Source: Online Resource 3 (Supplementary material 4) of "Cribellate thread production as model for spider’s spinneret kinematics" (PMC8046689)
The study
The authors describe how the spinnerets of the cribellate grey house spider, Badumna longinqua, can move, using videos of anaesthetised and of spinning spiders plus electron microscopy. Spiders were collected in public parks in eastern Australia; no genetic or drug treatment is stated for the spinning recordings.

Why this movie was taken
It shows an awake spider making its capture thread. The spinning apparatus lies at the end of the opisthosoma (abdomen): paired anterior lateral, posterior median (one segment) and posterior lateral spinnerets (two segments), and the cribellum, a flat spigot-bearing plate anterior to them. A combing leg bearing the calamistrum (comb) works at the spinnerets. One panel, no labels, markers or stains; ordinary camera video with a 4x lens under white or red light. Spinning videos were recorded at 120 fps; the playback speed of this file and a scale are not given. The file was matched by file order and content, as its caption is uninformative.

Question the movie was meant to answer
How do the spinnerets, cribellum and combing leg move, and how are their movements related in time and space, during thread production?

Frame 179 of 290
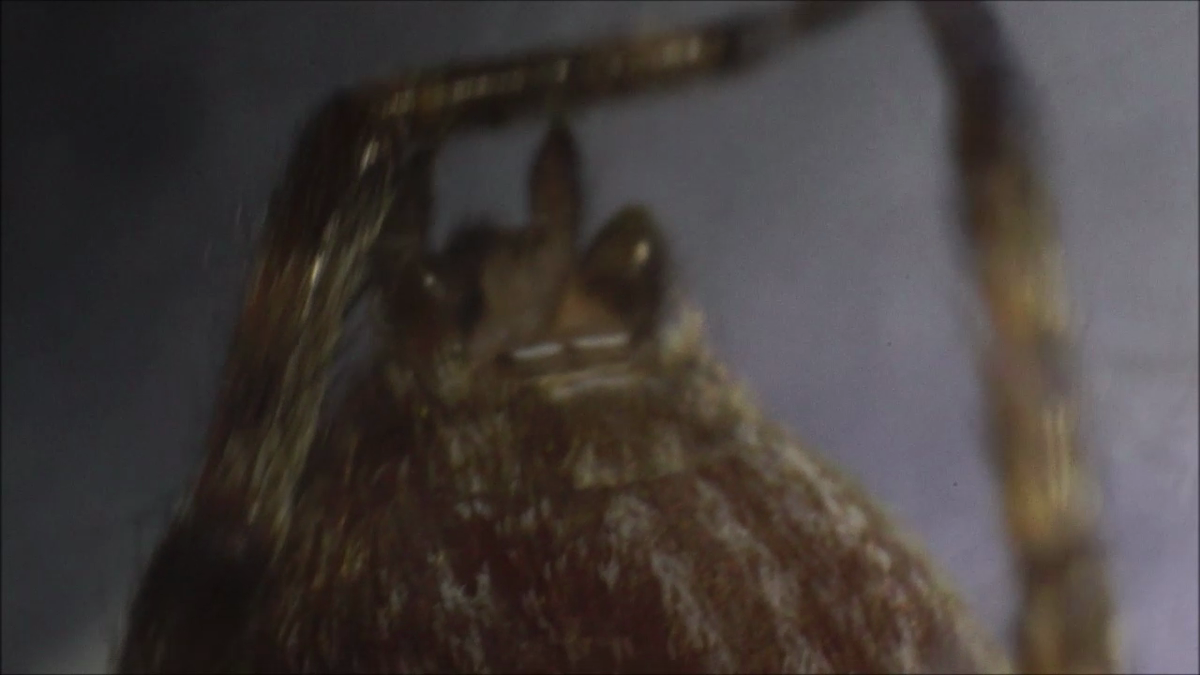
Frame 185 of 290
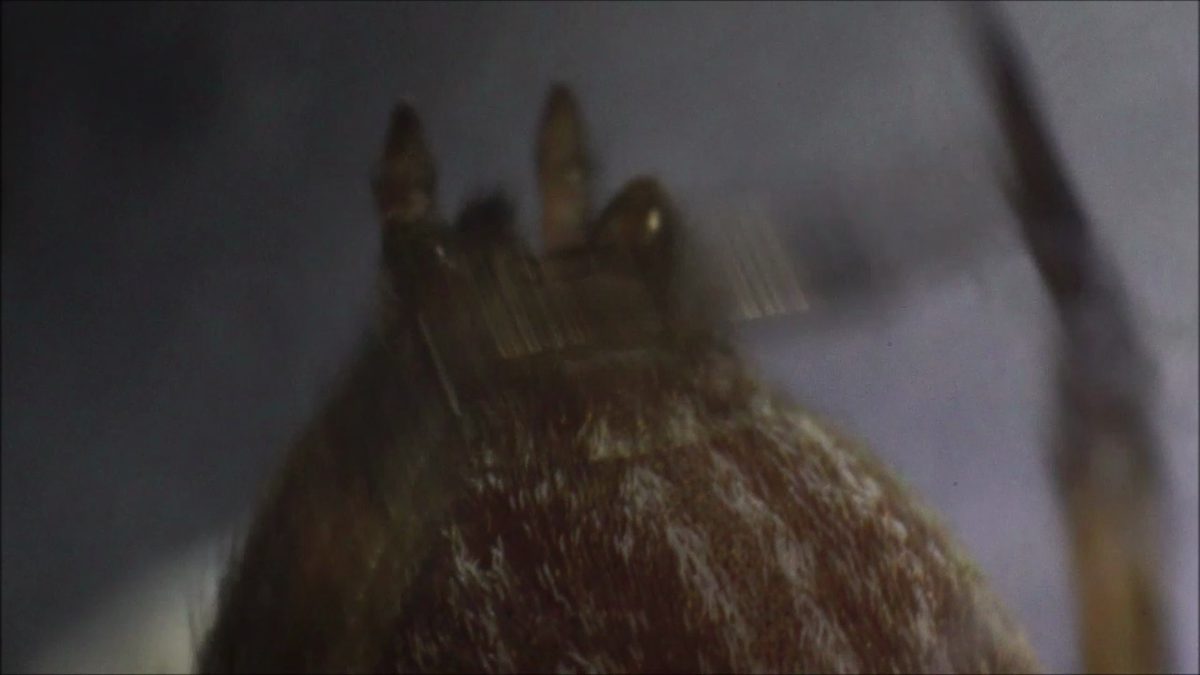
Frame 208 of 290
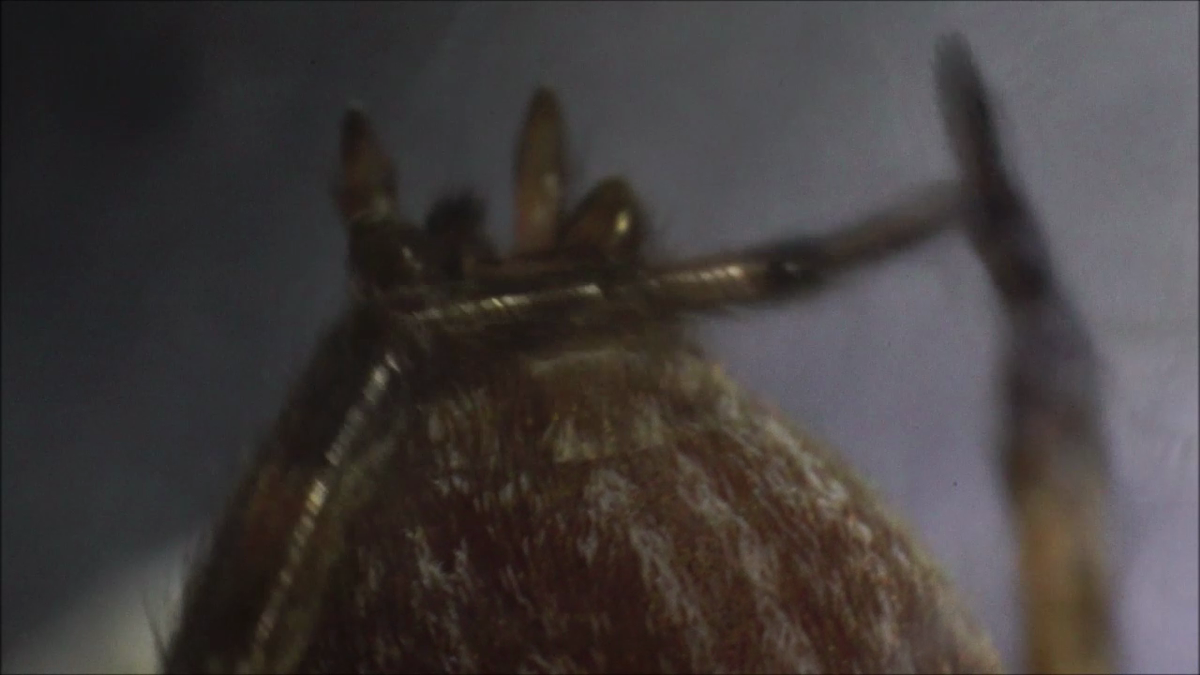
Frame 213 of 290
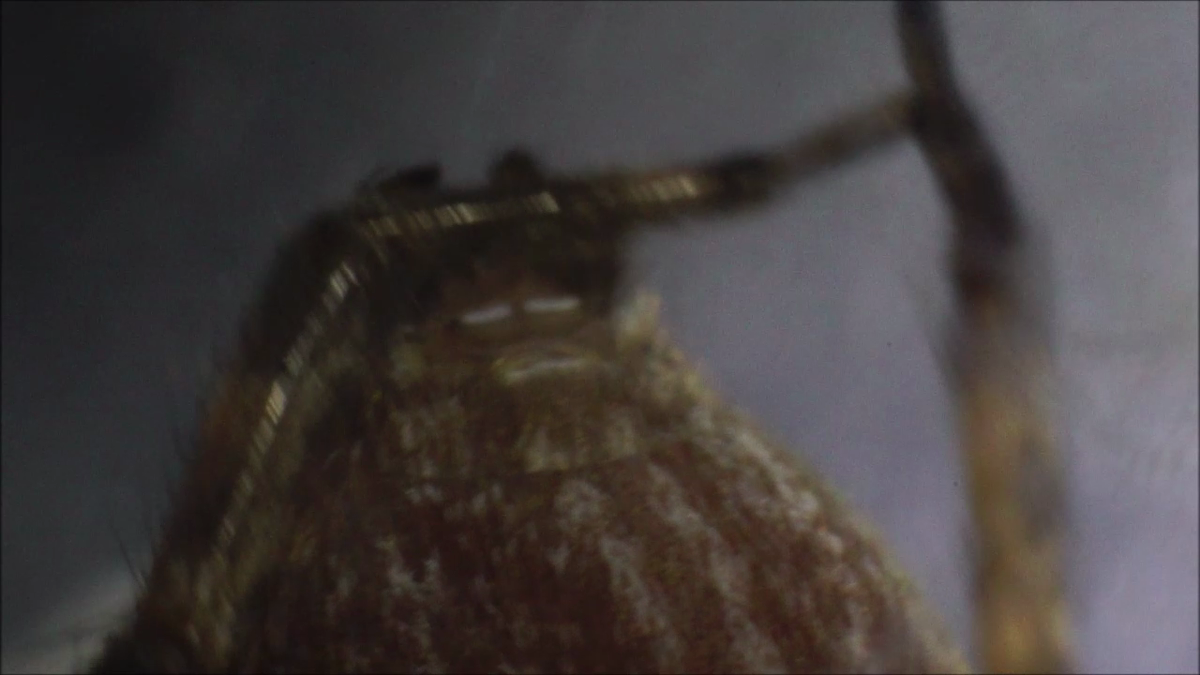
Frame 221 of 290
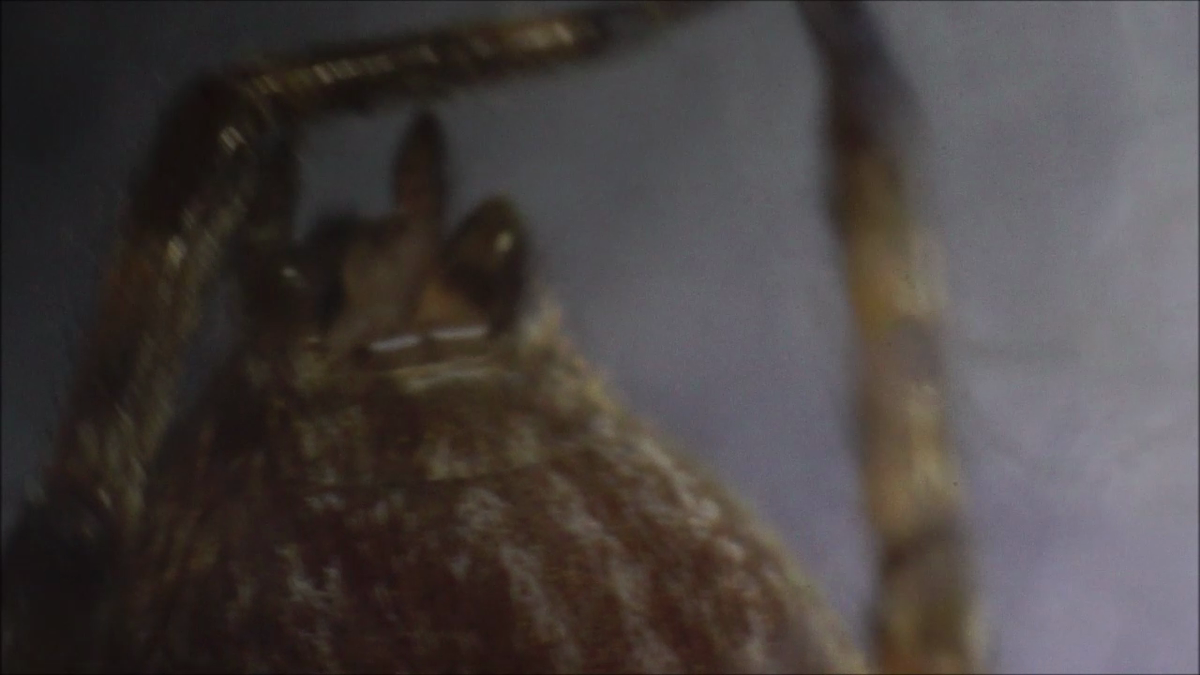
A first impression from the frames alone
Slender spinnerets fold unequally, and the one on the combing leg's side leans to the midline with its tip free. Seen: both stand upright at 208. At 213 the spinneret on the combing leg's side lies toward the midline while its tip still projects behind the leg, and its partner mainly looks shorter. By 215 neither projects. Similar poses occur at 67, 108 and 171. Inference: a push on the tips cannot give a sideways lean of a free tip, so active adduction is plausible, perhaps to lay supporting silk onto the mat. The left-right difference may mean the spinneret programme depends on which leg is combing. Pressure of the leg on hidden bases and oblique viewing remain alternatives.

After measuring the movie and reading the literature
Spider's silk spinnerets fold inward each stroke
In all 13 combing strokes measured in one spider both rear spinnerets fold forward together, one seeming to lean sideways and the other only to shorten; an angled camera view is the likeliest reason for the difference, and the paper itself prints this pose.

A cribellate spider combs silk from its cribellum with one hind leg while its long posterior lateral spinnerets add supporting fibres. The first reader noticed that, as the comb crosses, the spinneret on the combing-leg side leans to the midline with its tip free while its partner seems only to shorten.

What cannot be tested comes first: one spider, one combing leg and one camera are shown, so dependence on leg side and exact symmetry stay open.

The pose is real. It is plain at 208-215 and at 62-70 and 104-110, and occurs in 13 of 13 complete strokes after the body is held still by registration. The left tip moves about 108 px sideways and the right about 2 px, with no overlap between strokes.

That this is a true left-right difference is weakly supported. The two sides share a time course, and forward travel is 44 and 46 px in image axes. Against simple symmetry, it becomes 58 and 46 px once image tilt is corrected. The view is strongly oblique: with tips raised, their midpoint projects 71 px off the cribellum midline, and the authors call the view ventro-lateral. In such a view a mirror-image fold toward the viewer would look like this. Splitting the motion into about 52 px mirrored and 50 px shared describes that model but does not prove it. I put a roughly mirror-image fold at 78%.

Active movement is likely, not shown. Tips go forward while the leg goes backward, and anaesthetised spiders reach bent poses with no leg nearby. Timing does not settle it: little of the fold is done before the leg overlaps the visible bases. Contact with hidden bases or pull by silk could contribute, so the reader's free-tip argument does not exclude them.

The source paper already covers the movement. Fig 5a prints this pose; the text describes inward tilting, terminal-segment folding and antero-medial travel bringing posterior lateral spigots near the median ones. It draws the motion as mirror-image and calls the pairs synchronous. The nearest true left-right difference is the asynchronous posterior spinnerets of Kukulcania. Left over is only the unequal look of the two sides, most likely projection.

A decisive test would be two simultaneous views, or the same spider filmed from the same side after it changes its combing leg.

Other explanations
(1) True left-right difference linked to the combing leg: about 8%. For: sideways ranges do not overlap in 13 of 13 strokes; 27% left excess in tilt-corrected anterior travel. Against: same time course, oblique view shown by the resting offset, authors' statement that pairs move synchronously. (2) True left-right difference unrelated to the leg (fixed individual or postural asymmetry): about 12%; same evidence, and inseparable from (1) without a leg swap. Mirror-image fold takes the remaining 78%, artefact about 2%. Drive, a separate question: (3) leg pressing on hidden bases as main cause, about 9%. For: the fast fold coincides with the leg crossing the visible bases, and contact at onset is not excluded. Against: tip motion is opposite to the leg; bent poses without a leg. (4) Pull by silk held on the comb as main cause, about 9%. It could draw tips toward the leg; no strand is resolved here to test it. (5) Tracking or splice artefact of the pose itself: under 1%, visible by eye in 13 of 13 strokes.

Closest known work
Nearest: PMC8046689 (source, opened): same spinnerets, same fold, same pose printed; what is left is only separate left and right measurement. PMC6872738 (Kukulcania hibernalis, opened): posterior spinnerets move asynchronously to each other at 1.1 Hz, slower than the leg, a true left-right difference in timing; here both fold together in 13 of 13 strokes. PMC4785983 (Uloboridae and Deinopidae, opened): posterior spinnerets synchronous with the leg, abducting in the combing stroke and adducting on the return to link axial fibres with the mat; here folding falls in the combing stroke, as the source paper also reports. PMC11286164 (Kukulcania loops, opened by keyword): no matching passage. PMC10700320 (diving bell spider, not opened, abstract): symmetric spinneret movements in attachment discs. Searches on asymmetry and leg side found no report of a leg-dependent spinneret programme, within openly licensed titles and abstracts only.

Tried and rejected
A first tip tracker clipped the left tip at its window edge, replaced. Segment angle by principal axes was too noisy. Extrapolating the leg line to the spinneret bases failed because the leg bends, so leg-to-base distance is by eye only. Late phases 14-20 were unreliable under the leg, so onset during the return swing could not be measured. Correlation of lean size with the body's position in the frame was 0.36 over 13 strokes, too weak to use as a test of viewing angle. My earlier use of the shrinking midpoint offset as independent support for parallax was withdrawn, as was the claim that folding clearly starts before leg contact. No leg swap exists in the movie. The paper's text was read before the tracking, so measurement was not blind to it.

